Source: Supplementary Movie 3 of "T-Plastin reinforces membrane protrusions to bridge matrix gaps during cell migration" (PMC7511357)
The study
The authors print fibronectin stripes separated by non-adhesive gaps of different widths and film how human endothelial cells behave on them. They also study actin-bundling proteins and what these do in cell protrusions.

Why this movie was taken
It is part of the basic description of unmodified cells on different gap widths; other movies show narrower gaps. The cells are HUVEC (human umbilical vein endothelial cells, hTERT-immortalised), with no drug or knockout, added as a suspension to the pattern. Yellow is F-tractin-mCitrine, a reporter of F-actin. Magenta is labelled fibronectin, in stripes designed as 2 µm by 20 µm, which cells can adhere to. The dark spaces between stripes are coated with PLL-PEG, which cells cannot adhere to; the caption gives the gaps as 10 µm. Single panel, probably spinning-disc confocal. One frame every 30 s; the printed clock (min:s) runs from 00:00 to 249:30. Scale bar 10 µm.

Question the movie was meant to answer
How do the shape, edge and F-actin of a cell change over time on stripes separated by 10 µm gaps, and does it reach neighbouring stripes?

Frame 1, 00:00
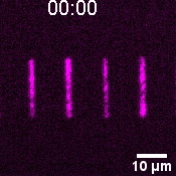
The system is an endothelial cell meeting a matrix that offers footholds only in strips. HUVECs bind fibronectin mainly through integrins such as α5β1. Bound integrins recruit talin and vinculin and couple to actin, so polymerisation at the cell edge can push the membrane forward while myosin pulls against the anchored sites. PLL-PEG resists protein adsorption and gives integrins nothing to hold, so an edge pushed over a gap must support itself until it touches the next stripe or falls back. In other cells, branched Arp2/3 networks drive broad lamellipodia and bundled filaments stiffen filopodia; which of these, if either, can span about 10 µm here is what the experiment probes. F-tractin-mCitrine will report where F-actin builds up.

At this moment the matrix is unoccupied: four fibronectin stripes, about 20 µm long and separated by gaps close to the stated 10 µm, carry no detectable F-actin signal. The suspended cell has therefore not yet settled into the imaged plane, though a cell floating above it would be missed. Fibronectin is unevenly deposited, and one inner stripe is thinner and fainter than its neighbours, so it may offer fewer integrin-binding sites.

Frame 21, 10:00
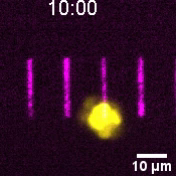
The cell has landed and is making its first contact with fibronectin, still rounded and blebbing. It came into the imaged plane between 06:00 and 06:30, just beyond one end of the thin, faint stripe, and then rocked several micrometres to either side over non-adhesive surface. At 07:30 a dim lobe touches, or stops within about 0.5 µm of, the end of one neighbouring stripe, but it has withdrawn more than 2 µm by 08:00. By 09:00 the body lies within about 2 µm of the neighbour on the other side. Membrane can therefore cross a whole gap, yet brief contact, if it occurred, did not hold. At 10:00 the cell covers the last 5 µm or so of the stripe between them. Such easy displacement suggests weak attachment, with PLL-PEG offering no grip; settling, fluid flow or blebbing itself could have moved it.

Its rounded lobes change position between frames 30 s apart, as expected of blebs: myosin-driven pressure probably pushes membrane off the cortex, which then reassembles actin and pulls it back. The F-tractin signal is too saturated and out of focus to resolve cortex or adhesion-linked actin. No thin lamellipodium or filopodium is visible. The sparse fibronectin evidently did not prevent contact, though firm adhesion is unproven.

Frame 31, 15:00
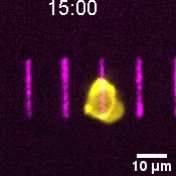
The cell is turning its loose contact into a hold on one stripe, while blebbing continues. Until about 13:30 the body still swings across the stripe and throws out large lobes on alternating sides. At 12:30 one comes within 1-2 µm of the neighbouring stripe, but it has withdrawn within a minute without a lasting contact. Pressure can therefore push membrane most of the way over a gap, but without adhesion it does not stay.

From 14:00 the outline sharpens, and by 15:00 the cell tapers along its stripe and covers the lower two-thirds of it. This suggests that integrins are engaging fibronectin and actin polymerisation is advancing the edge, though adhesions are not labelled. F-tractin now resolves a bright rim around a widening dim centre, probably the nucleus or actin-poor cytoplasm entering the focal plane as the cell flattens. A dimmer lobe remains outside that rim, as expected of a bleb beyond the old cortex.

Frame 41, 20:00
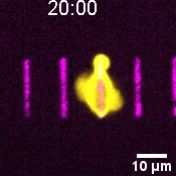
The cell has now spread along its whole stripe, even though the fibronectin there is thin, and its body still blebs over the gaps on both sides. Its leading end advances about 8 µm in 5 min, mostly after 17:30, narrowing to a neck centred on the stripe. Integrin engagement coupled to actin polymerisation probably drives this, while pressure may inflate the rounded tip, which now overhangs the stripe end by 1-2 µm. The opposite end tapers to a point at the stripe's other end, suggesting anchorage at both.

The lateral lobes turn over within a minute or so, switching sides and position, and none reaches a neighbouring stripe. Persistence along fibronectin but not across PLL-PEG suggests that adhesion, not protrusion itself, is limiting.

The F-tractin-poor centre has narrowed to a spindle over the stripe, roughly 3 µm wide. This makes a nucleus less likely than I suggested; an actin-poor zone above the contact fits better, though saturation hides detail.

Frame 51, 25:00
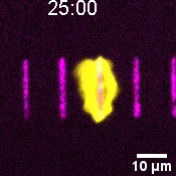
The cell holds its stripe while its body keeps reshaping around it, from a diamond with a necked tip to a spindle at 24:30 and a block along the whole stripe at 25:00. These outlines change completely between frames 30 s apart, so the block is a passing shape. The bulb at the leading end deflates by 22:30 to a thin point still on the fibronectin, then rounds out again by 23:30. This supports pressure inflating the bulb, and suggests that adhesion keeps the tip in place when pressure falls. The opposite end pushes about 2 µm past the fibronectin by 21:30 and is still 1.5-2.5 µm beyond it up to 25:00, so a short overhang can recur or persist beside an anchored end.

Faint lateral blebs still switch sides until 22:30; one at 21:30 comes within 1-2 µm of a neighbour and is gone 30 s later. Later bulges are mostly as bright as the body and lie nearer the leading end, perhaps because the cell is settling into focus or rebuilding cortex in them. None reaches a neighbour; at 25:00 the nearest edge is about 3 µm short. The F-tractin-poor centre becomes narrow and uneven, again unlike a nucleus. No thin lamellipodium or filopodium is resolved.

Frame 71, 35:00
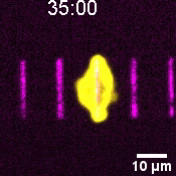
The cell stays anchored to its single stripe, neither leaving nor crossing, while blebbing continues. Its outline switches from frame to frame between diamonds that taper to both stripe ends, as at 26:30, and fuller, lobed forms. The long axis stays fixed throughout, probably by adhesion along the fibronectin, while cortical tension repeatedly draws in the unsupported flanks.

Lobes, some dim and probably sparse in actin, keep appearing on alternating sides. Those at 26:30, 27:30, 30:30, 31:30 and 34:30 come within about 2 µm of a neighbouring stripe, and a very faint one at 30:00 within about 1 µm, but none makes a lasting contact. At 35:00 only a small bleb remains, and both neighbours are still 4 µm or so away.

The ends also cycle within a minute: one overhangs the fibronectin by about 3 µm at 25:30, about 1 µm at 26:30 and almost 3 µm again at 27:00. The overhang I described as possibly persistent is therefore a repeating event.

The F-tractin-poor centre stays over the stripe, but its dim area widens to about 4 µm around 33:30, so a nucleus is possible again. No thin lamellipodium or filopodium is resolved.

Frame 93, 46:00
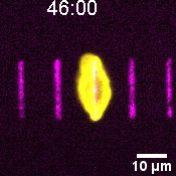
The cell remains in the same state, anchored to one stripe and blebbing without crossing. At 37:00 it draws into a compact diamond with both ends close to the fibronectin boundary, then bulges again. Cortical contraction and pressure therefore probably still dominate over sustained spreading.

Both flanks bulge, but lobes on one side reach further. At 38:30, 42:30 and 44:00 they come within about 2 µm of the same neighbouring stripe, and a dim, broad lobe at 39:30 stops only about 1 µm short, the closest approach of this interval. It is gone 30 s later. On the other flank, distinct lobes at 36:30, 38:00 and 41:30 stop about 2.5 µm short. The difference may reflect a locally weaker cortex, the cell's internal layout or chance among a few events. By 46:00 only a lobe beside one end remains, and neither neighbour is in contact. That each lobe withdraws between one frame and the next suggests pressure-driven membrane with no hold beneath it.

The F-tractin-poor zone keeps its place through these shape changes as a spindle roughly 3 µm by 9 µm, slightly off the stripe on the side away from the larger bulges. Such stability fits a nucleus or a fixed actin-poor region; without a nuclear marker, either is possible. No thin lamellipodium or filopodium is resolved.

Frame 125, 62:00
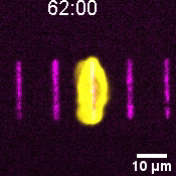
The cell pushes out on both flanks of its anchored stripe, but it still cannot turn protrusion into a foothold. A bright lobe at 48:00 comes within about 2 µm of the neighbour on the side favoured before. Lobes on the opposite flank come within about 2.5 µm at 57:30, and at 59:30 both flanks extend at once, to about 2 and 2.6 µm from their stripes. The one-sided bias I described was therefore temporary.

The flank beside the F-tractin-poor zone forms an angular point near mid-length at 51:30, 54:00, 56:30 and 58:30, drawn out to a narrow nub at 59:30. Each time it is absent or moved in the next frame or two, and the other flank also reaches furthest near mid-length, where the cell is widest. Repeated brief protrusion, rather than one lasting actin-driven extension, fits best. Bulges there are probably favoured because mid-length membrane lies farthest from the anchored ends. The ends meanwhile stay on the fibronectin, probably held by adhesions.

By 62:00 both lateral extensions have withdrawn, leaving about 5 µm on each side, while one end swells about 2.5 µm past its stripe. Contraction or pressure shifting within the cell could explain this. The F-tractin-poor zone narrows and widens but keeps its place.

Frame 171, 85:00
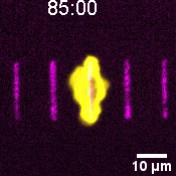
The cell is still stuck in a blebbing, single-stripe state more than 75 min after landing. On continuous fibronectin, endothelial cells usually leave this phase for broad, flat spreading. Carcinosarcoma cells on patterned surfaces form blebs where adhesion is low and lamellipodia where it is high (PMC3989058). One thin stripe probably supports too little integrin signalling here, for instance through Rac and Arp2/3, to shift the balance away from contractility.

At 66:00 the cell is a spindle tapering to the stripe ends, with a very faint lobe that comes within 2-3 µm of a neighbour. Brighter protrusions follow on both sides: a nub at 69:30, a broad lobe on the opposite flank at 73:30, and two rounded, dimmer lobes at 78:00, one of which comes within about 2 µm of its neighbour. At 78:30 the other flank does nearly the same. None makes contact, and by 85:00 the gaps are again about 4 µm.

No lateral lobe keeps its place from one 30 s frame to the next. Both flanks reach furthest near mid-length, so the nub beside the F-tractin-poor zone at 69:30 and 85:00 does not mark a special protrusive site. At 85:00, waists separate both rounded ends from the middle, perhaps through local cortical contraction, while the F-tractin-poor zone stays put.

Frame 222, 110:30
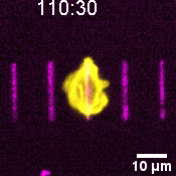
The cell still blebs on one stripe, and its internal F-actin structure now resolves where saturation had hidden it. Its footprint does not grow, staying near 210-220 µm² against about 250 µm² at 30 min, so this is not visible spreading. F-tractin dims steadily while fibronectin on the untouched stripes fades too, so bleaching probably exposes much of the detail, though thinning or actin loss could add to it.

By 101:00-102:00 the F-tractin-poor zone extends to both sides of the stripe, about 6-7 µm across. At 110:30 bright streaks run through it roughly parallel to the fibronectin, perhaps bundles tensioned between the end adhesions, though cortical folds could look similar. The zone is therefore not simply one nucleus beside the stripe; bundles beneath a nucleus remain possible.

Lobes turn over as before. A faint bleb at 93:30 stops about 2 µm short of one neighbour, and a bright, rounded lobe at 101:00 stops about 2 µm short of the other; both are gone in the next frame. At 110:30 the body is briefly 16 µm broad while one end withdraws to a thin tip still on the fibronectin, probably held by adhesion. Neither neighbour is contacted; the gaps remain about 3 and 4 µm.

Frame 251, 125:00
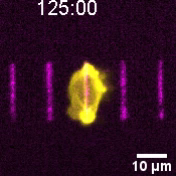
The cell's hold changes: its ends, which had stayed on or past the fibronectin boundary, now begin to slip back along the stripe in turn. The broad body of 110:30 draws in to about 11 µm by 112:00. By 115:30 the end where the cell landed overhangs by about 2 µm while the far end bares about 1 µm of stripe. This reverses by 120:00-122:00, when the landing end bares more than 2 µm, and flips again by 125:00. In the first 90 min after spreading neither end uncovered as much as 1 µm. Cortical contraction shifting cytoplasm between the ends could explain the seesaw, and adhesion at the tips has probably weakened. Nothing here reports myosin or adhesions.

The interior opens into a wide, actin-poor area while F-actin concentrates at the ends. At 125:00 one flank is dim and smooth with a thin F-actin rim. This could be a large bleb rebuilding its cortex or thinning cytoplasm, and it need not be a lamellipodium. The opposite flank carries a bright point with faint haze, about 2-4 µm from its neighbour, but no neighbour is contacted.

The internal streaks have largely gone by 120:00, which weakens my suggestion of lasting tensioned bundles and favours folds or short-lived actin.

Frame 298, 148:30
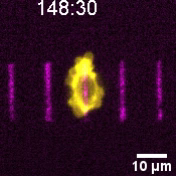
The cell still blebs on its one stripe after more than two hours, and small dim blebs now stud its flanks and ends. The wide, dim flank of 125:00 is replaced by an even spindle 30 s later, so it was probably a large bleb or briefly thinned cytoplasm, not lasting spreading. The small rounded lobes are 2-3 µm across and lie outside a brighter F-actin ring; fading of the saturated reporter may make them easier to see. Many small cortical weak points venting pressure locally could explain them, and the opposing gaps are never crossed: the nearest lobe, at 140:30, stops about 3 µm short.

Streaks parallel to the fibronectin return at 125:30 and 129:00 and fade again. By 140:30 the F-tractin-poor zone is a compact oval, about 6 by 10 µm at 148:30, which makes a nucleus plausible again.

The ends keep slipping in turn. The far end lies back from its boundary from about 125:00 to 131:00; by 147:30-148:30 it overhangs by nearly 3 µm, while the landing end has drawn back and uncovered about the last 2 µm of fibronectin. Adhesion there is therefore less permanent than I suggested.

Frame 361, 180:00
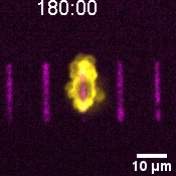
The cell remains in a blebbing, poorly spread state after three hours, its contractile body shuttling along one stripe instead of extending onto a second. Near 160:00 the body swells past the landing end, at 169:30 past the far end, near 174:00 past the landing end again, and by 180:00 it has reversed once more. Each time the opposite end draws back, baring up to about 3 µm of fibronectin, although both ends overhang at 164:00. Alternating cortical contraction probably drives cytoplasm back and forth, with the ends slipping while contact nearer the middle holds. This makes lasting adhesion at the tips, as I proposed earlier, less likely.

The fibronectin bared at the landing end is now much fainter, about a fifth of its starting signal, while stripes without a cell keep about half. Bleaching alone should affect both. The cell may have cleared or taken up fibronectin there, as endothelial cells internalise fibronectin fragments with α5β1 integrin (PMC5122980), though uptake is not visible here.

Two broad, F-actin-poor lobes appear on one flank at 164:00 and have collapsed by 164:30. The closest lobes, at 151:30 and 172:30, stop 2-3 µm short of a neighbour. The F-tractin-poor zone widens at 154:00 and 175:00 and is a compact oval of about 5 by 8 µm at 180:00, as a nucleus under variably flattened cytoplasm could produce.

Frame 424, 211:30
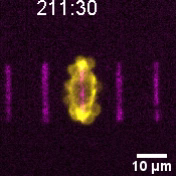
The cell makes its closest approach to a neighbouring stripe in more than two and a half hours, but still fails to gain a foothold. At 196:00 one flank pushes out a broad, F-actin-rich extension tipped by a dimmer lobe that stops about 1 µm short of the fibronectin. Bright ridges inside it suggest that blebs formed on older blebs whose cortex had reassembled, although local actin assembly could also extend it. It has shrunk back within 30 s, as fast as the plainer blebs, and at 201:00 the opposite flank bulges instead. A broad, F-actin-poor lobe on the first flank at 185:00 is likewise replaced by 185:30.

Cytoplasm drawn from one end may feed the extension, since the landing end bares 3-4 µm of stripe at 196:00; but it had been bare for more than 2 min already, so the link is loose. Both ends lie back from their boundaries from about 205:30 to 208:00, then overhang again at 211:30, so the alternating contraction I proposed cannot explain every cycle; whole-cell contraction and relaxation probably contribute.

The F-tractin-poor zone is about 4 µm wide during that compaction and widens to about 6 µm afterwards. This fits changing cell height or cortical contraction better than a fixed nuclear outline.

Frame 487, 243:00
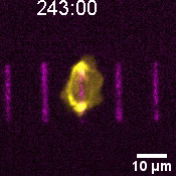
The cell still shuttles along its one stripe after four hours, and its F-actin-rich rim now gives way along most of one flank. From 220:00 to 226:30 the far end lies 1-2 µm back from its boundary while the landing end overhangs, with a bright clump and then a neck beside it, consistent with local cortical contraction. The landing end then withdraws, baring nearly 4 µm of fibronectin at 233:30, refills by 238:00 and withdraws again by 243:00, while the far end mostly moves the other way. The alternating contraction I proposed therefore fits this interval. At 238:00 the emptied far end keeps a thin tip on fibronectin, so adhesion sometimes does hold there.

At 237:30 a dim bleb crosses most of one gap, stopping about 2 µm short of the neighbour, and it is gone 30 s later. Another at 235:00 stops about 3 µm short on the opposite side.

At 243:00 a broad, dim flank merges with the F-tractin-poor centre, while the opposite rim stays bright. A ruptured or detached cortex feeding a large bleb is likely; thin, spreading cytoplasm is less so. This merging supports the cortex, rather than a nucleus alone, setting the zone's outline. Neither neighbour is reached.

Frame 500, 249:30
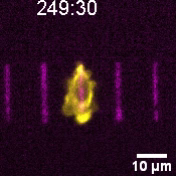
The cell ends the movie still holding its one stripe, contractile and blebbing, with no second foothold. The broad, dim flank of 243:00 is replaced within a minute by a bright F-actin rim fringed with small blebs. This favours a large bleb retracting as its cortex reassembled, not spreading cytoplasm. The opposite rim then opens into dim lobes by 247:30-248:30, and bright F-actin ridges mark that flank by 249:30, probably the same cycle.

The landing end first draws back further, baring almost 4 µm of fibronectin until 246:30, then refills within about 2.5 min and becomes a bright bulb at the boundary. The far end meanwhile shrinks from an overhang to a thin tip on its stripe. Alternating contraction again fits.

A broad, dim lobe at 249:00 stops about 3 µm short of one neighbour, and no lamellipodium or filopodium is resolved. Over four hours, membrane came within about 1 µm of a neighbour several times after the cell settled, and touched or nearly touched one while it was landing, but lasting contact never followed. The 10 µm gap thus confined this cell, although its sparse fibronectin or poor condition may have contributed.

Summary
The endothelial cell can hold fibronectin through integrins but gets no grip on PLL-PEG, so membrane pushed over a gap must catch the next stripe or fall back. The cell entered the imaged plane between 06:00 and 06:30, rounded and blebbing, and rocked between stripes; at 07:30 a lobe touched or nearly touched one neighbour without holding. It spread along one thin, faint stripe by 20:00 and stayed there until 249:30. Blebs, probably driven by myosin-generated pressure, swelled over both gaps and usually withdrew between frames 30 s apart. The closest after settling stopped about 1 µm short of a neighbour (12:30, 30:00, 39:30, 196:00). The footprint never grew after about 30 min, shrinking from roughly 250 to 190 µm². From about 98:00 F-actin detail resolved better, partly because the reporter dimmed: a bright rim with dim lobes outside it surrounded an F-tractin-poor centre. From about 115:00 the hold itself changed. The ends, which had stayed on the fibronectin, began to slip back in turn, baring up to nearly 4 µm of stripe. Contractility probably outweighed the protrusive signalling that one narrow stripe could support.

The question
The cell changed from a rounded, blebbing body to an elongated one about 20-23 µm long, aligned with a single stripe and passing through diamond, spindle and lobed forms. Its edge was dominated by short-lived blebs, with no lamellipodium or filopodium resolved. F-actin was saturated at first, then visible as a rim, end accumulations and transient streaks around a dim centre (148:30, 249:30). No lasting contact with a neighbouring stripe was seen. In the study's companion movies, one cell on 4 µm gaps and one on 8 µm gaps spread over several stripes as broad, flat sheets. The 8 µm cell sent out spikes and reached both neighbours within minutes of spreading, so such protrusions are resolvable in this kind of recording. The contrast fits a limit between 8 and 10 µm, but it rests on one cell per gap. This cell lay on sparse fibronectin and blebbed from the start, so the movie answers clearly for this cell and only partly for 10 µm gaps in general.

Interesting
1. From about 115:00 the two ends swell and withdraw in turn, irregularly, with reversals mostly 5-20 min apart; before that they do not alternate. I am confident of the alternation and its late start, less of the cause. Contraction at one end may drive cytoplasm to the other once tip adhesion weakens, but both ends withdrew together at 205:30-208:00. Image myosin light chain and an adhesion marker such as paxillin, then inhibit ROCK locally.

2. Blebbing lasts four hours, which could mean that too little adhesion keeps contractility dominant, or that the cell is unhealthy. In carcinosarcoma cells, low-adhesion patterns favour blebs and high-adhesion ones lamellipodia (PMC3989058). The persistence is clear; the cause is not. Compare many cells on wider or denser stripes with a viability dye, and test whether blebbistatin or active Rac restores spreading.

3. Fibronectin bared at the landing end from about 170:00 keeps only about a fifth of its starting signal, while cell-free stripes, including a similarly faint one, keep about half. The cell may have pulled off, degraded or internalised it; endothelial cells do take up fibronectin fragments with α5β1 integrin (PMC5122980). My confidence is moderate that the loss exceeds bleaching and low for the mechanism, because that end began faint and the middle of the stripe shows no clear extra loss. Look for intracellular fibronectin with and without integrin-blocking antibody or protease inhibitors.

